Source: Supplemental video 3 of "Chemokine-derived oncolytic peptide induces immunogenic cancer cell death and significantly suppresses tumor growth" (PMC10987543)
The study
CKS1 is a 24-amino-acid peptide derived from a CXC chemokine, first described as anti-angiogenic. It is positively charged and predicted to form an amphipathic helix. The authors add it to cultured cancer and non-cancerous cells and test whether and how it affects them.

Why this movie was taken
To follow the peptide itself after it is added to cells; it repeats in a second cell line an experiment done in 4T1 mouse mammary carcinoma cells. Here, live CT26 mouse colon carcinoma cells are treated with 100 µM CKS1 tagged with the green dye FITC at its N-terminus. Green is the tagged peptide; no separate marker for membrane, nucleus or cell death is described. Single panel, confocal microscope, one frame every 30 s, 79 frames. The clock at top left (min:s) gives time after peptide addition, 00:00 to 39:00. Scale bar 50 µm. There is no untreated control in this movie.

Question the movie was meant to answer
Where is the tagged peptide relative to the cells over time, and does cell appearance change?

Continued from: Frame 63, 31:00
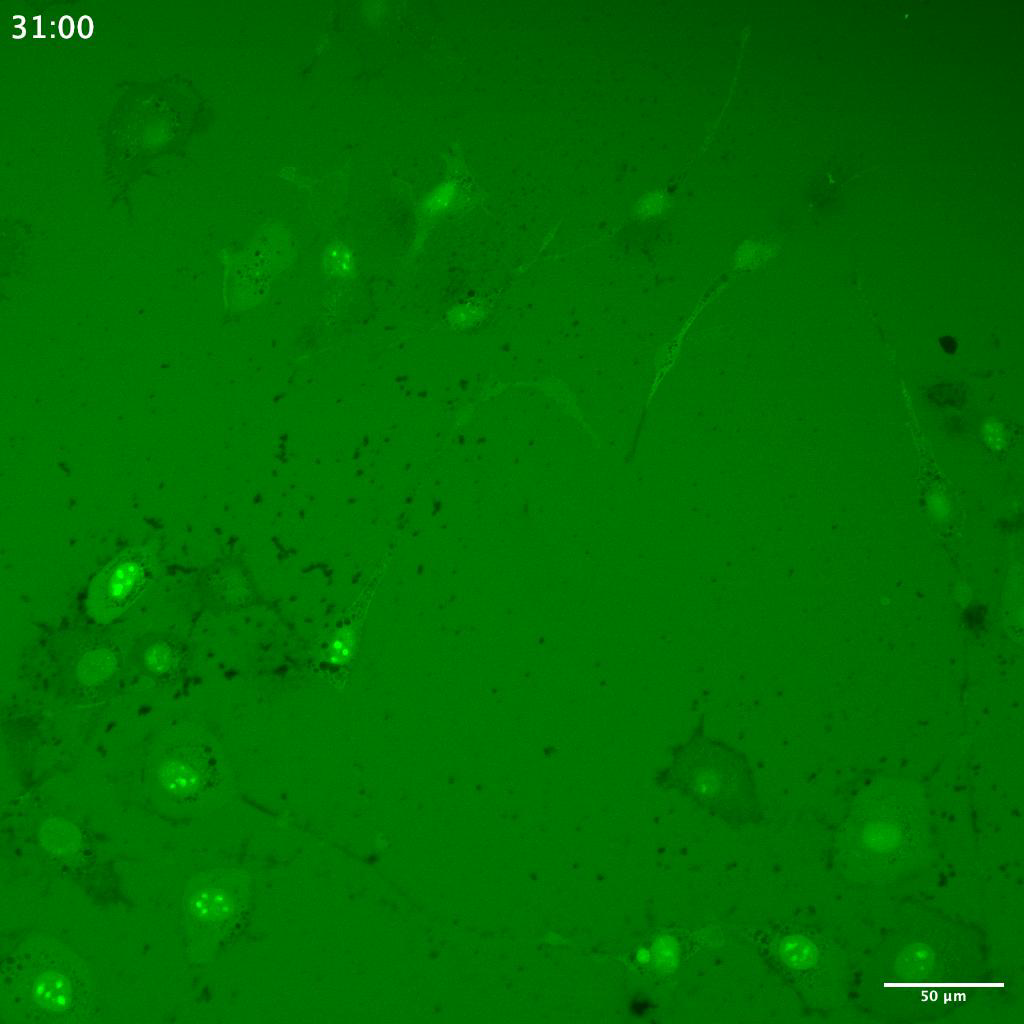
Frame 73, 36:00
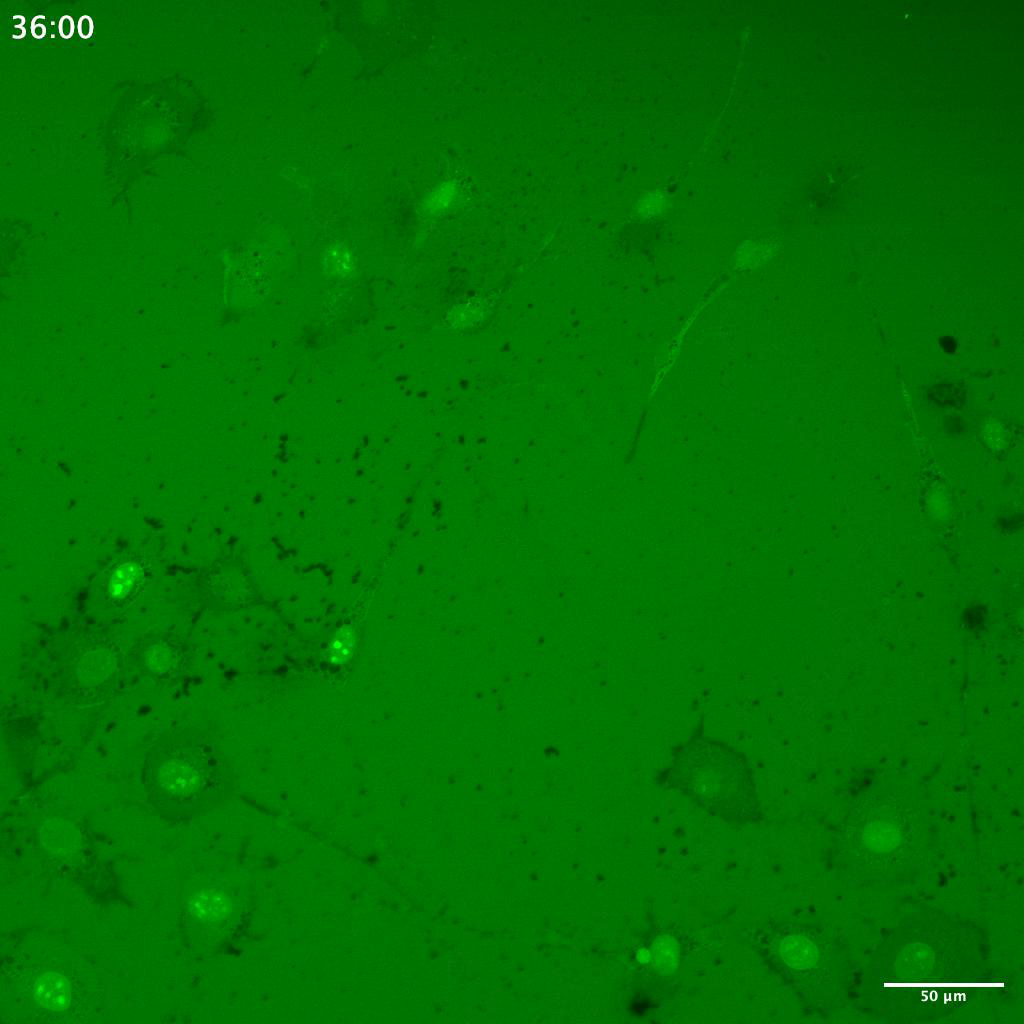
The CT26 cells that still held CKS1 in their cytoplasm now let it go, while the probable nuclei give theirs up more gradually. In the oval cell of the left cluster, cytoplasmic signal falls from about 31:30 and is gone by 33:00–33:30, yet its nucleolus-like spots stay bright. The large lower-right cell loses its cytoplasmic signal between 32:30 and 34:30, leaving a smooth nuclear oval. Peptide in the two compartments therefore seems to be held differently, probably by soluble proteins and RNA in the cytoplasm and by anchored RNA or chromatin in the nucleus. The two losses may still be linked: in both cells the nuclear signal, nearly steady before, falls by about a quarter in the 5 min around and after emptying. By 36:00 the typical nucleus holds about half of its peak excess.

The curved, nucleus-free end of the tripolar cell's process fades almost to bath level by 36:00, so such emptying needs no nucleus. A cell just below the left cluster instead sinks below bath level from about 31:30, perhaps because a dense residue excludes peptide or quenches FITC. In the cell beneath it, nuclear spots blur from about 33:30, perhaps as nucleoli disperse.

Many small fragments still exclude CKS1, so they may be sealed vesicles or solid debris. No cell regains its barrier.

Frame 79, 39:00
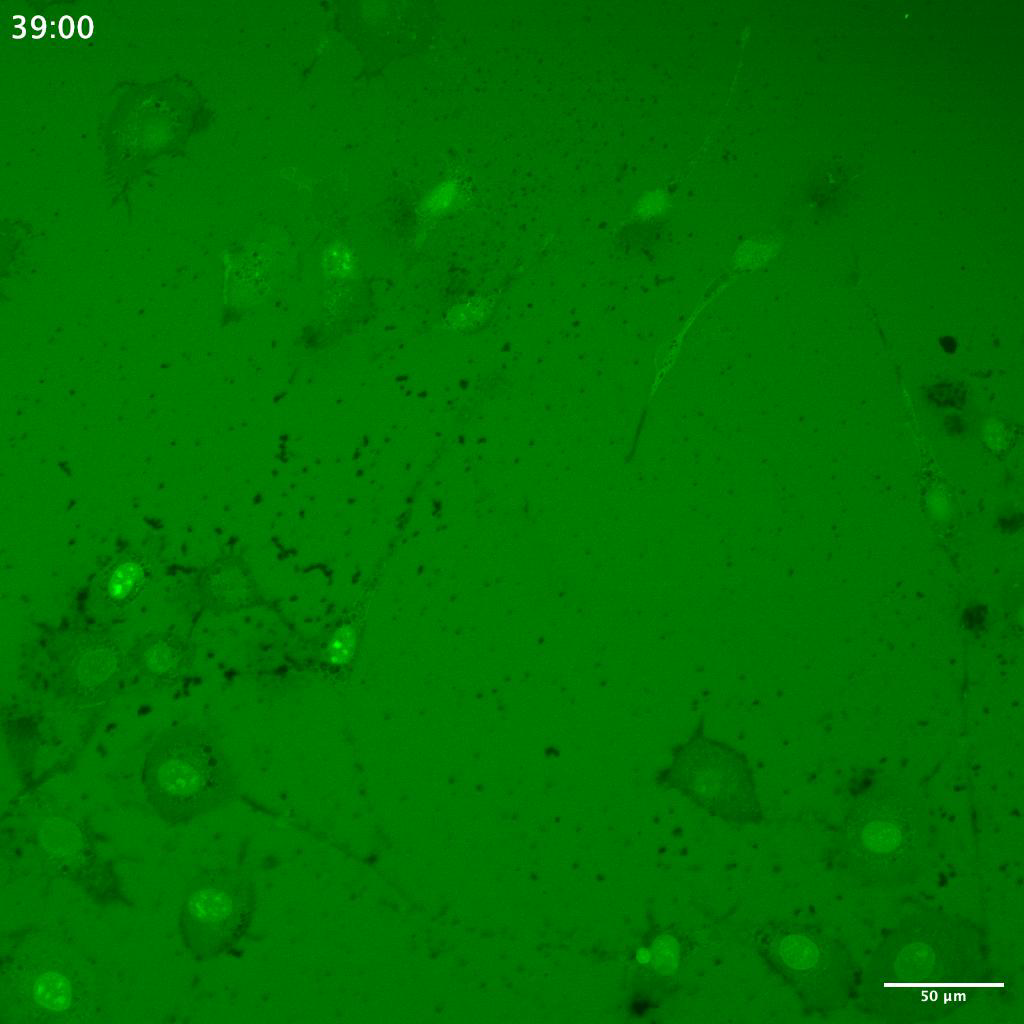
The breached CT26 cells settle toward an end state: emptied cytoplasmic remnants around nuclei that are also losing CKS1. One rounded cell near the bottom left makes the cytoplasmic shift during this interval. Its cytoplasm slides gradually from slightly above bath level at 36:00 to below it by 39:00, exposing a sharp cell outline, while its nucleus stays brighter than the medium but dims. The lower-right cells' outlines darken a little too. Because peptide can already enter, below-bath signal no longer indicates an intact barrier; an insoluble residue of cytoskeleton and membranes probably occupies volume or quenches FITC.

Nucleolus-like spots soften in several cells, and the broad nucleus in the left cluster fades to bath level. By 39:00 the typical nucleus keeps only about 40% of its peak excess, with cells ranging from none to almost 90%. Nucleolar dispersal or slow loss of RNA with its peptide could explain this. Bleaching may add to it, since bright specks in the medium also fade, but it does not explain the differences between cells.

Peptide-excluding fragments keep accumulating. No cell recovers or detaches wholesale. The sequence across the movie, deformation, leak, nuclear loading, then emptying, fits lytic death, but without an untreated control or death marker, the movie alone cannot prove CKS1 causes it.

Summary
The plasma membrane of a CT26 cell should exclude a charged 24-residue peptide, and at 00:00 every cell in view excludes CKS1. Membranes then fail one cell at a time. Thin processes go first, from about 04:00; three cell bodies leak between 04:30 and 06:30; failures spread until the last excluding cell gives way at 21:30–22:30. Several cells bleb while still dark, then pale over about 1–2 min, which suggests that ions and water leak before a larger breach admits peptide. Others leak over 5 min or stall half-filled. Filling is diffuse, so direct permeabilisation fits better than endocytosis. From about 07:00, CKS1 exceeds bath level in probable nuclei and nucleolus-like spots, implying binding, perhaps to RNA. From about 18:00, early-failing cells lose cytoplasmic peptide, and nearly all have done so by 39:00, some within 1–2 min. Nuclei lose theirs more slowly: the typical nucleus keeps about 70% of its peak excess at 31:00 and 40% at 39:00. The remnants stay attached, many below bath level, and none regains its barrier. The sequence resembles lytic death.

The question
The movie answers this clearly for location and appearance, and only partly for mechanism. CKS1 is outside all cell bodies at 00:00, inside some at 08:30, and inside nearly all by 21:00, concentrated in probable nuclei. At 31:00 and 39:00 what remains bound is mainly there, but declining. Appearance changes too: cells bleb, processes bead or vanish, and bodies become granular remnants. No peptide-rich rim appears around excluding cells, but bright medium would hide a thin one. The frames cannot confirm nuclear identity or death without markers, or attribute the damage to CKS1 rather than FITC, light or culture conditions without controls. In the same study's movies, 4T1 cells given FITC-CKS1 show the same sequence, and calcein-loaded 4T1 cells given CKS1 with no stated tag bleb and lose calcein, so the tag is probably not essential.

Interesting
1. CKS1 collects in several discrete spots within the probable nucleus (21:00), visible in several cells before the body equilibrates. These are probably nucleoli binding cationic peptide through RNA, or through acidic proteins such as nucleophosmin, which binds arginine-rich motifs (PMC4786410). I am fairly confident of the location, less so of the partner. Test with a nucleolar marker, RNase on permeabilised cells, and a scrambled FITC-peptide of equal charge.

2. Cells sharing one bath fail up to 17 minutes apart, and one long process fills over some 130 µm in 2 min while its soma excludes peptide for 5 min more. Each cell may have its own threshold, set by surface anionic lipid, cortical strength or repair, and failing processes may seal off. The timing is clear; the cause is a guess. Image annexin V binding, calcium and a small impermeant dye together, and add osmotic protectants of graded size.

3. Cytoplasm empties after it fills, sometimes abruptly, and nuclear loss usually speeds up afterwards. This could be a second rupture releasing protein-bound peptide; confidence is moderate, since bleaching may add to slow dimming. Express a soluble fluorescent protein, measure LDH release, vary illumination, and test glycine, which limits NINJ1 clustering and rupture in macrophages (PMC9754625).

